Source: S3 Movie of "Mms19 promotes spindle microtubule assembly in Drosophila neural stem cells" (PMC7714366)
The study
The authors examine mitosis in neuroblasts (neural stem cells) of third-instar Drosophila larval brains, comparing wild type with Mms19P, a P-element insertion in the third exon of Mms19 that causes loss of function.

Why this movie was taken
It is part of the live imaging of neuroblasts going through mitosis. A dissected Mms19P mutant brain expresses EB1::GFP (green, the only channel) from a poly-ubiquitin promoter. EB1 binds and tracks growing microtubule plus ends. The GFP signal is absent from the nuclear region until nuclear envelope breakdown, and its appearance there was used to time that event. Single panel, spinning disk confocal, 63x objective, z-stacks with 2 µm steps; whether the frames are projections or single planes is not stated. One frame per minute; the printed clock runs from -11 to 23 min, with 0 taken to be the onset of nuclear envelope breakdown. Scale bar 5 µm. Neighbouring cells are also visible.

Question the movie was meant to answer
How does the mitotic spindle form and behave over time in a neuroblast lacking Mms19 function, and how long does mitosis take?

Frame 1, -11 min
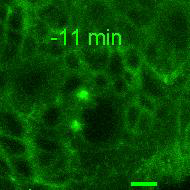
The cell at the centre is a larval brain neuroblast, a stem cell that normally divides asymmetrically to renew itself and bud off a smaller ganglion mother cell. In fly neuroblasts generally, one centrosome keeps its microtubule aster through interphase, while the other matures near mitotic entry and moves to the opposite side of the nucleus. Once the envelope breaks down, microtubules from both centrosomes, helped by those nucleated around chromatin, build a bipolar spindle, and anaphase waits until kinetochores are properly attached. EB1::GFP binds growing plus ends, so it reports where microtubules are polymerizing, not the whole lattice. This brain lacks Mms19 function; in other work Mms19 is linked to iron-sulfur protein assembly and to Xpd and the Cdk-activating kinase, so its loss could plausibly affect mitotic kinases or the microtubules they regulate.

The neuroblast is now before nuclear envelope breakdown, probably in early prophase: its nucleus, roughly 7 µm across, still excludes EB1. Two centrosomes already nucleate microtubules, seen as compact EB1 foci, one somewhat larger. They lie about 6 µm apart but beside the same face of the nucleus, so separation has begun without reaching opposite poles. Smaller neighbouring cells also exclude EB1 from their nuclei, consistent with interphase.

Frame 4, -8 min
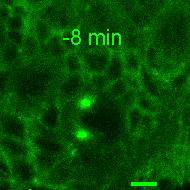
The neuroblast is still in prophase and is building up its second centrosome without pushing the two further apart. The initially weaker centrosome now gathers about as much EB1 as its partner, so more microtubule ends are growing from it. This fits maturation, in which Polo kinase generally drives recruitment of pericentriolar material and γ-tubulin, though neither is labelled here.

The centrosomes remain about 6 µm apart, but the pair has shifted roughly 2 µm along the nuclear surface while nearby cells barely moved, and its axis has begun to turn, by about 8°. The nucleus now tapers into the gap between them, and in the last minute both asters have stretched along its flanks. Motors anchored on the envelope or microtubules pushing against it could reposition the pair and deform the nucleus; rotation of the nucleus or a change in focal plane could look similar. The nucleus still excludes EB1, so its envelope remains a barrier and spindle microtubules cannot yet reach the chromosomes.

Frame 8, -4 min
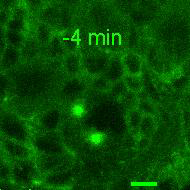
The neuroblast swings its centrosome pair around the nucleus without driving the two apart. The axis between them turns by about 40°, fastest in the last minute, while their separation stays near 6 µm. Both centrosomes move the same way, 2 to 3 µm each, while the nucleus and neighbouring cells hardly shift, so this is not whole-cell drift. Probably dynein on the envelope or cortex pulls on both asters, turning them as a unit. Separation usually needs unequal or outward forces, such as Klp61F (kinesin-5) sliding between the asters, and that seems weak or paused here, though movement in depth could hide some separation.

Both centrosomes remain strong EB1 sources. Their asters stretch and round up from minute to minute, and the one that arrived later in strength is still somewhat elongated, so aster shape is not a steady guide to the pull. The nucleus still excludes EB1. With four minutes to breakdown, the centrosomes still sit on one side, so spindle assembly may begin from poorly opposed poles; this cell alone cannot show whether that comes from Mms19 loss.

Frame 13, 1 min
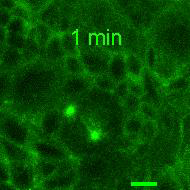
The neuroblast breaks down its nuclear barrier and begins turning its asters into a spindle. EB1 is sharply excluded until -3 min, starts entering by -2 min and reaches the cytoplasmic level by -1 min, slightly before the clock's zero. Neighbouring nuclei stay EB1-poor, so a focus change is unlikely to explain this. Cdk1-driven disassembly of nuclear pores probably raises permeability first; in fly neuroblasts, envelope membranes can persist around the forming spindle.

At 1 min, one centrosome sends a diffuse EB1 plume into the region between the poles, beside the former nucleus, while its partner shows no comparable extension. Microtubules growing from it, perhaps joined by chromatin-nucleated ones, are probably starting to engage chromosomes, which are unlabelled.

The pair keeps turning the same way, another 17° or so by 0 min, and then stops. Its centrosomes reach about 7 µm apart around breakdown, then return to about 6.5 µm, still on one side of the former nucleus. In the study's wild-type movie the centrosomes straddle the nucleus about 9.5 µm apart one minute before breakdown, and EB1 fills the space from both. This mutant cell therefore starts from poorly opposed poles and one active-looking side; no bipolar spindle is visible yet.

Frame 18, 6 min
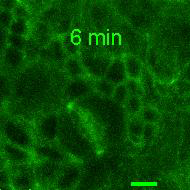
The neuroblast now converts its poorly opposed asters into a bipolar spindle, and separates its poles only after nuclear envelope breakdown. At 2 min the EB1 plume from one centrosome broadens towards chromatin, while its partner is barely joined. By 3 to 4 min growing microtubules span the gap in a bowed array, which straightens by 6 min. The poles go from about 7 to 10.5 µm apart, mostly between 2 and 4 min, then hold. The initially better-connected pole travels furthest, so the forming spindle probably pushes it outward, with kinesin-5 sliding antiparallel microtubules. This push undoes part of the earlier turn: between 1 and 4 min the axis swings back by nearly 20°, before creeping forward again by 6 min. The late-joining centrosome is still linked to the spindle body only by a thin, dim neck, so few plus ends grow there.

Both centrosomal EB1 foci fade as the spindle body fills in, while neighbouring cells do not dim similarly, so bleaching is an unlikely explanation. The foci fade in the same way in the study's wild-type movie, so this is probably a normal shift of plus-end growth from asters to spindle, though poles leaving focus could contribute. Neither chromosome alignment nor anaphase can be judged yet.

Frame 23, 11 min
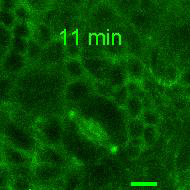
The neuroblast completes a bipolar spindle and then holds it, with no sign of anaphase 11 min after envelope breakdown. The EB1-rich body widens from about 3 to 4 µm, mostly by 8 min, becoming a symmetric fusiform array as more microtubules grow, probably including kinetochore fibres and chromatin- or augmin-dependent ones. Its poles stay about 10 to 10.5 µm apart, suggesting balanced outward sliding and inward forces, with no elongation or midzone forming. The wild-type spindle in the study's companion movie is longer, about 12 µm, and is bipolar within about 2 min of breakdown.

The spindle also turns by about 17°, mainly between 6 and 8 min. Cortical dynein acting through Pins and Mud aligns neuroblast spindles with polarity, so this may be alignment, although polarity is unlabelled.

The late-joining centrosome connects more broadly by 7 min, but at 11 min dim gaps separate both centrosomes from a blunter body. Similar or deeper gaps appear in the wild-type spindle, so they probably show where few plus ends grow rather than weak pole focusing. The centrosome that was dimmer at 6 min regains EB1, so its fading was temporary. Wild-type neuroblasts leave mitosis about 6 to 7 min after breakdown in other work (PMC4660220), and the companion wild-type cell enters anaphase by 7 to 8 min; an active spindle checkpoint could explain this wait.

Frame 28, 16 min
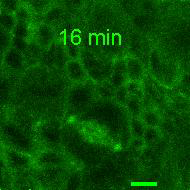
The neuroblast remains held in a metaphase-like state 16 min after envelope breakdown. Its poles stay 10 to 10.7 µm apart, the EB1-rich body stays in one piece, and no midzone or furrow appears. The spindle is not inert: EB1 still marks both centrosomes and the body, so microtubules keep growing while outward sliding and inward forces roughly balance. The longer wait strengthens the idea of an active checkpoint delaying APC/C-Cdc20, perhaps because some kinetochores lack stable attachment, but neither chromosomes nor checkpoint proteins are labelled.

The spindle turns another 9° or so, mostly between 12 and 13 min, then keeps that angle. Neighbouring cells do not rotate with it, so cortical dynein pulling on astral microtubules is a likely cause.

The body becomes somewhat blunter and broader from 14 min. A dim gap or thin neck still sets each centrosome apart, its strength varying between minutes. Because the wild-type companion spindle has gaps at least as deep, this most simply reflects few growing ends near the poles, and is no evidence of detachment or of a mutant focusing defect.

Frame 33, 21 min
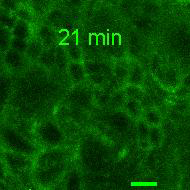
The neuroblast leaves its metaphase-like state and enters anaphase about 17 to 18 min after envelope breakdown, so the wait was a delay rather than a permanent arrest. The spindle body dims abruptly at 18 min, and the poles separate from about 10 µm at 16 min to 12.5 µm at 19 min and 15.5 µm at 21 min. Checkpoint release, with APC/C destroying cyclin B and securin, would fit, though chromosome separation is unlabelled.

By 20 min the broad array narrows into a thin central bundle, as expected when kinetochore fibres shorten and antiparallel microtubules form a midzone that slides the poles apart. One pole moves two to three times as far as the other, carrying its end of the cell outward, while the less mobile pole stays within the broad, EB1-poor cytoplasm that surrounded the metaphase spindle. The cell also begins to pinch: from 20 min EB1-rich neighbouring tissue pushes in on one flank, 8 to 9 µm from the less mobile pole, and closes from about 6 to about 2 µm from the spindle axis by 21 min. This is probably the cleavage furrow, although no membrane is labelled. The larger daughter is probably forming around the less mobile pole and the smaller one around the travelling pole, the asymmetry typical of neuroblasts; tilt in depth could contribute.

The axis holds its angle, so the earlier rotation had set the division direction.

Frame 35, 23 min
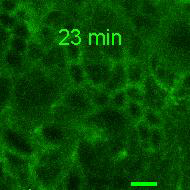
The neuroblast has nearly stopped driving its poles apart and is probably in telophase, reorganizing the microtubules between them. Pole separation gains less than 1 µm after 21 min, ending near 16 µm, so anaphase B sliding is nearly finished. The central bundle dims at 22 min, then by 23 min a broader EB1-rich patch lies between the poles, consistent with plus ends growing in a midzone. In other cells, centralspindlin and Feo (PRC1) organize such arrays, which help position the furrow.

The patch spans roughly 5 to 11 µm from the bright pole, brightest at 6 to 7 µm, so it crosses the probable furrow rather than lying wholly in one daughter. The wedge of EB1-rich neighbouring tissue stays about 8 µm from that pole and close to the axis, with a less distinct inward band on the opposite flank. Towards the bright pole, EB1-poor cytoplasm still flanks the midzone on both sides, as it flanked the earlier spindle; towards the other pole the cell appears much narrower. The bright pole therefore probably lies in the larger daughter, the future neuroblast, though membranes and reformed nuclei are not visible.

The farther centrosome fades to a thin streak, while its partner stays bright. That matches the stronger aster normally kept by the neuroblast, unless the faint one simply left focus. Despite the 17 to 18 min delay, this mutant cell completes bipolar elongation; completed cytokinesis is not shown.

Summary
A neuroblast builds a bipolar spindle from two centrosomes once its nuclear barrier opens, and normally delays anaphase until kinetochores attach. EB1::GFP reports growing microtubule plus ends. From -11 to -4 min this Mms19P cell strengthened its weaker centrosome and swung the pair around the nucleus, but kept them about 6 µm apart on one side. EB1 entered the nuclear region from about -2 min. Microtubules then grew into the spindle region mainly from one centrosome, and the poles moved to about 10.5 µm apart, mostly between 2 and 4 min. By 8 to 11 min the array was a full fusiform spindle. It held that length to 16 min while turning and becoming blunter. Anaphase elongation began at about 17 to 18 min and slowed after 21 min at roughly 16 µm. A probable furrow pinched in from 20 min, and by 23 min a patch of growing ends, probably midzone, lay across it. Checkpoint release and spindle-sliding motors probably drove the later steps, but neither was labelled.

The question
The movie answers this largely for one cell. This mutant forms a bipolar spindle, but from poorly opposed centrosomes (-11, -4 min), with one-sided outgrowth (1 to 2 min) and most pole separation after envelope breakdown (2 to 4 min). The spindle is complete by about 8 min, holds a steady length to 16 min and elongates from about 18 min. Breakdown to anaphase therefore takes 17 to 18 min, and mitosis lasts at least 23 min, because completed cytokinesis is not seen. In the study's wild-type movie the centrosomes straddle the nucleus 9.5 µm apart before breakdown, a bipolar spindle of about 12 µm forms within about 2 min, and anaphase begins at 7 to 8 min; other work gives mitotic exit 6 to 7 min after breakdown (PMC4660220). The delay is thus roughly twofold against that cell and fits the companion mutant movies, but single cells cannot show how variable it is, and nothing here reports its cause.

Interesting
1. The centrosome axis turns about 60° before breakdown, swings back about 20° as the spindle first lengthens (0 to 4 min), then turns forward again by about 30° by 16 min. A polarity cue may pull throughout and be overridden briefly by spindle assembly. I am confident of the turning, not its cause. Image Baz or Mud with EB1, and deplete Mud or dynein.

2. At 1 to 2 min only one centrosome feeds the spindle region, although both asters are equally bright. Another mutant movie from the study shows the same, while its wild-type cell fills in from both sides. I am fairly confident of the pattern, not of whether poor centrosome placement or weak microtubule growth causes it. Dim gaps beside the centrosomes are not such a difference: the wild-type spindle has them too. Image tubulin, a centrosome marker and chromosomes in z-resolved stacks, in mutant and wild type.

3. At 20 to 23 min the more mobile pole appears to enter a narrow daughter, while the bright centrosome stays in the broad one, so size and aster asymmetry seem preserved despite the delay. Confidence is moderate, because the cell outline is inferred from EB1-rich neighbours. Follow Centrobin or Cnn with a membrane marker through cytokinesis.

